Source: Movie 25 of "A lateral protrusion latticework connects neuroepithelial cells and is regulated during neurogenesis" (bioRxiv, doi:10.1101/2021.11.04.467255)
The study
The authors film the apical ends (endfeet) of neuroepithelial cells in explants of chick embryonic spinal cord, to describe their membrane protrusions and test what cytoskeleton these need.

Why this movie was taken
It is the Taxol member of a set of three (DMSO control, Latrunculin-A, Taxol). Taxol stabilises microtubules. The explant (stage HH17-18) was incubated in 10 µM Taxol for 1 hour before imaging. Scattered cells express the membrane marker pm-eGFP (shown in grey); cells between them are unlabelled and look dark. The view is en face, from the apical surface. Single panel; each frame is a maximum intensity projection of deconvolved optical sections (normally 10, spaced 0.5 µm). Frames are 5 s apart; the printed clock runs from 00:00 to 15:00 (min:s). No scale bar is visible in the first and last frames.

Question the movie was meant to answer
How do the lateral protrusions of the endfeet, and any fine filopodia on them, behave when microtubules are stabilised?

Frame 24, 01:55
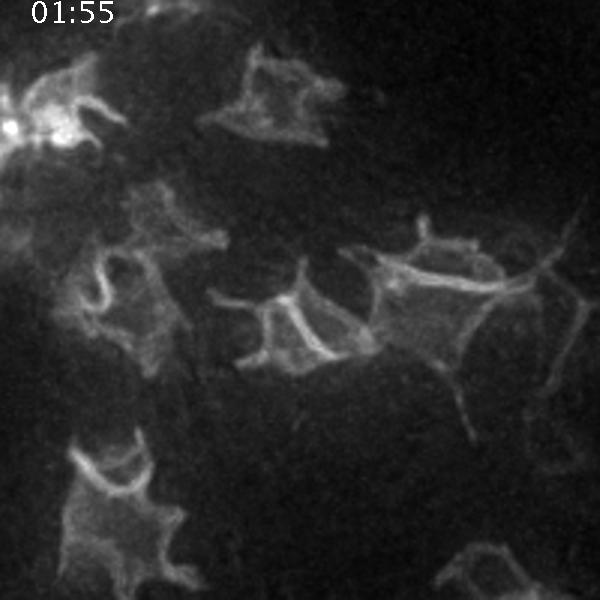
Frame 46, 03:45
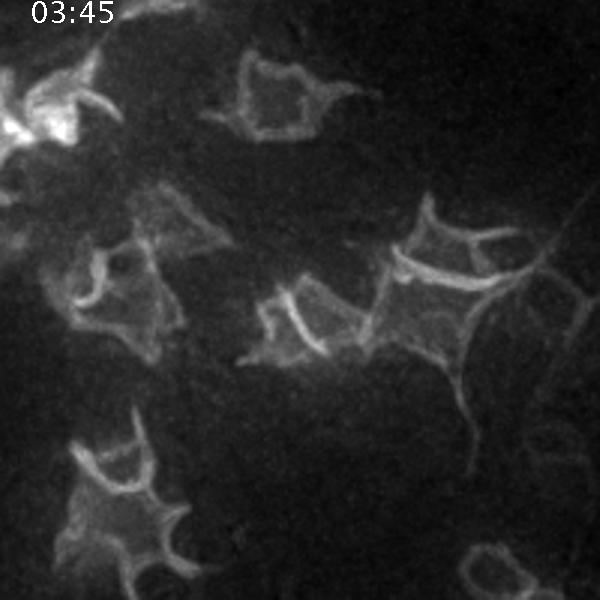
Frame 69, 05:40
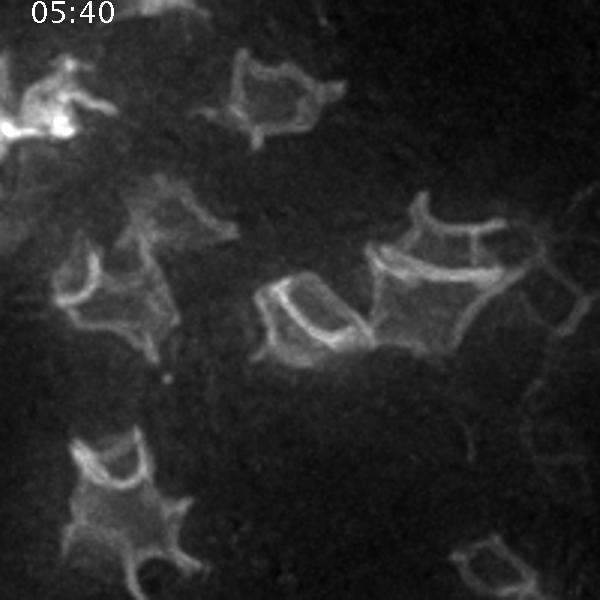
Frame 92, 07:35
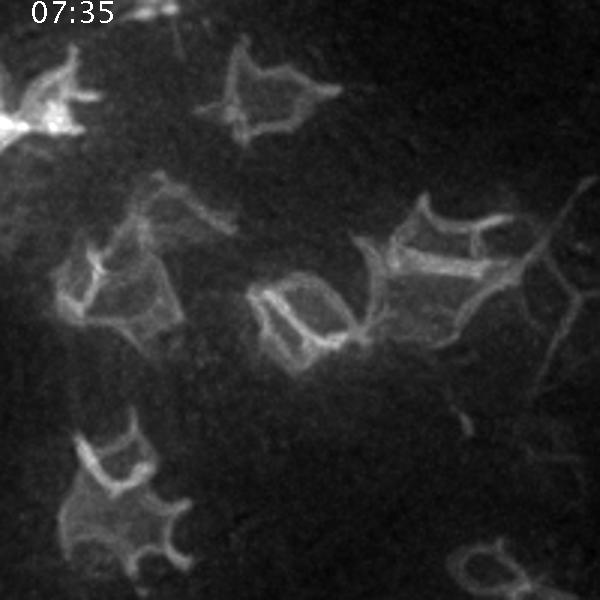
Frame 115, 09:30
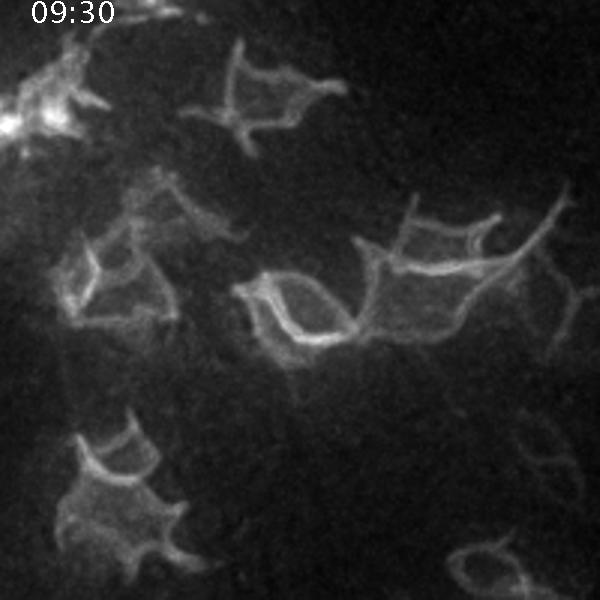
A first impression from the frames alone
The two longest processes of one endfoot lose and regain their shafts in the same time window. Seen: the lower process is longest at 04:25 and is only a distal strand by 05:40. The far process loses its shaft by about 04:55. The far shaft returns from about 06:10 and the lower shaft from about 06:25. The processes leave different corners, while the cell's body, bars and short spikes stay visible. The notes favour purely local control, but this overlap hints at a shared, cell-wide change, such as a pulse of contractility, calcium or membrane tension that thins long shafts. A shared shift in depth is the main rival; the uppermost cell's side finger also looks faint at its base near 05:05. There is only one clear shared episode, and the far process's later loss near 12:15 has no obvious partner.

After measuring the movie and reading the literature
Fading shafts are not special to one cell
Two long processes of one embryonic nerve-tissue cell lost their visible stalks at nearly the same moment while a piece of each stayed behind, but only one stalk clearly came back, and processes of three other cells in the view were also faint around then, so nothing points to a signal private to that cell.

Two limits come first. No completed test asks whether this one overlap exceeds chance: the loss detector dates the lower process to frame 62 but the far one to frame 39. And depth cannot be read from projections.

Neuroepithelial endfeet in this Taxol-treated explant carry short spikes and a few long, thin lateral filopodia. The first reader saw the two longest processes of one endfoot lose and regain their shafts together and suggested a cell-wide pulse.

The loss is seen in both processes. The lower one's proximal contrast falls from 25.5 at frame 53 to 12.5 at frame 62 and 7.2 at frame 71 (background 4.4); the far one's falls from 13.2 to 5.9 over frames 56-62. A distal part of each stays visible. Clear regain is seen in one of two: the far shaft regrows by frame 77, while the lower proximal shaft never exceeds 9.2 up to frame 98.

The behaviour is not private to this endfoot. All seven shafts measured, in four cells, drop below threshold at some time, 16 losses in all. A distal piece left alone is visible in four of seven shafts in three cells. In the DMSO control one filopodium does the same: proximal contrast 33.8 to 8.4, distal 22-36. So neither Taxol nor this cell is required for the motif.

Is the timing shared? For losses, same-cell coincidences number one against 0.63 expected (p = 0.49), and that one is in the top cell; different-cell coincidences number two against 4.6 (p = 0.97). The two shafts are anticorrelated over the movie, -0.37. But evidence also points the other way. Six of seven shafts, across four cells, are below threshold at frames 62-64 and 68-73, four returns fall at frames 73-82, several cross-cell pairs correlate, and one dim-cell edge and this cell's top spur weaken. I did not test this cluster against chance. It would favour a field-wide change, not a signal private to one cell. Flat sharpness, persistent distal pieces and a stable dim ring argue against a simple focus shift.

Figure 7A shows this field and marks the detached-looking strand at 06:40 as a filopodium without comment. Local, reversible actin-free segments are known in induced filopodia of cultured cells; applying that here is inference.

I conclude that separate local events are the likeliest account (about 50%), with a field-wide change next (about 30%) and a cell-private pulse unlikely (about 7%). The practical caution is that in projections a strand without a shaft may be miscounted.

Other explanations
1. Field-wide change across cells, either a small depth shift (about 15%) or a bout of filopodial withdrawal (about 15%). For: the 6-of-7 overlap and clustered returns above; dim-cell edge 1 falls from 18.4 at f53 to 13.2 at f62, and this endfoot's top spur from 53.7 at f50 to 30.8 at f65. Against a depth shift: sharpness flat; distal pieces persist; dim-cell edge 2 rises 13.4 to 16.8 (f53-62); ring bottom stays 8.5-10.2 to f74. Against a bout: different-cell loss times show no excess (p = 0.97).
2. Local tilt of a process out of the 5 micrometre stack: included in the best explanation, perhaps a third of it; needs unprojected stacks.
3. Cell-wide pulse (contractility, calcium, tension) private to this endfoot: about 7%. For: losses within about 15 s. Against: unequal recovery, the other cells' shafts in the same window, the far gap at f148-154 unpartnered. No reporter imaged.
4. Distal strands belong to another labelled cell: about 7%. For: the dim neighbour shares a junction with the far process. Against for the lower one: a single continuous line at f46-54.
Remainder: other.

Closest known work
Nearest: PMC2682576 (opened by keyword). I-BAR-induced filopodia in B16F1 cells form transient actin-free segments after actin withdrawal, and these can refill. Same: a segment of one filopodium changes locally and reversibly. Differs: cultured cells, induced filopodia, actin imaged, membrane stays visible. Left as new: only that a membrane-marked shaft disappears in projection while a distal piece stays, in a few endfoot filopodia.
PMC8995095 (opened by keyword): published version of the source; filopodia are extended and counted, Taxol has no effect; retrieved passages do not treat this motif.
PMC7018976 (opened by keyword): model in which tension and composition set nanotube radius and beading. Same: local change of tube shape. Differs: theory.
PMC10941656, PMC6888727, PMC4766498: search openings only, not opened.

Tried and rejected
Whole-field focus loss: not favoured, but not ruled out (contrary values listed under rivals). Bleaching, splicing, repeated frames: rejected. First kymographs without drift correction were misplaced for several control processes and replaced. Pearson correlation was dropped as the main synchrony test because of slow trends and sideways motion; its positive pairs are reported. The loss-time test has low power (2 losses each in lower and far) and misses the reported event. Not run: a chance test of the 6-of-7 overlap, of return times, and of synchrony in Movie 23.

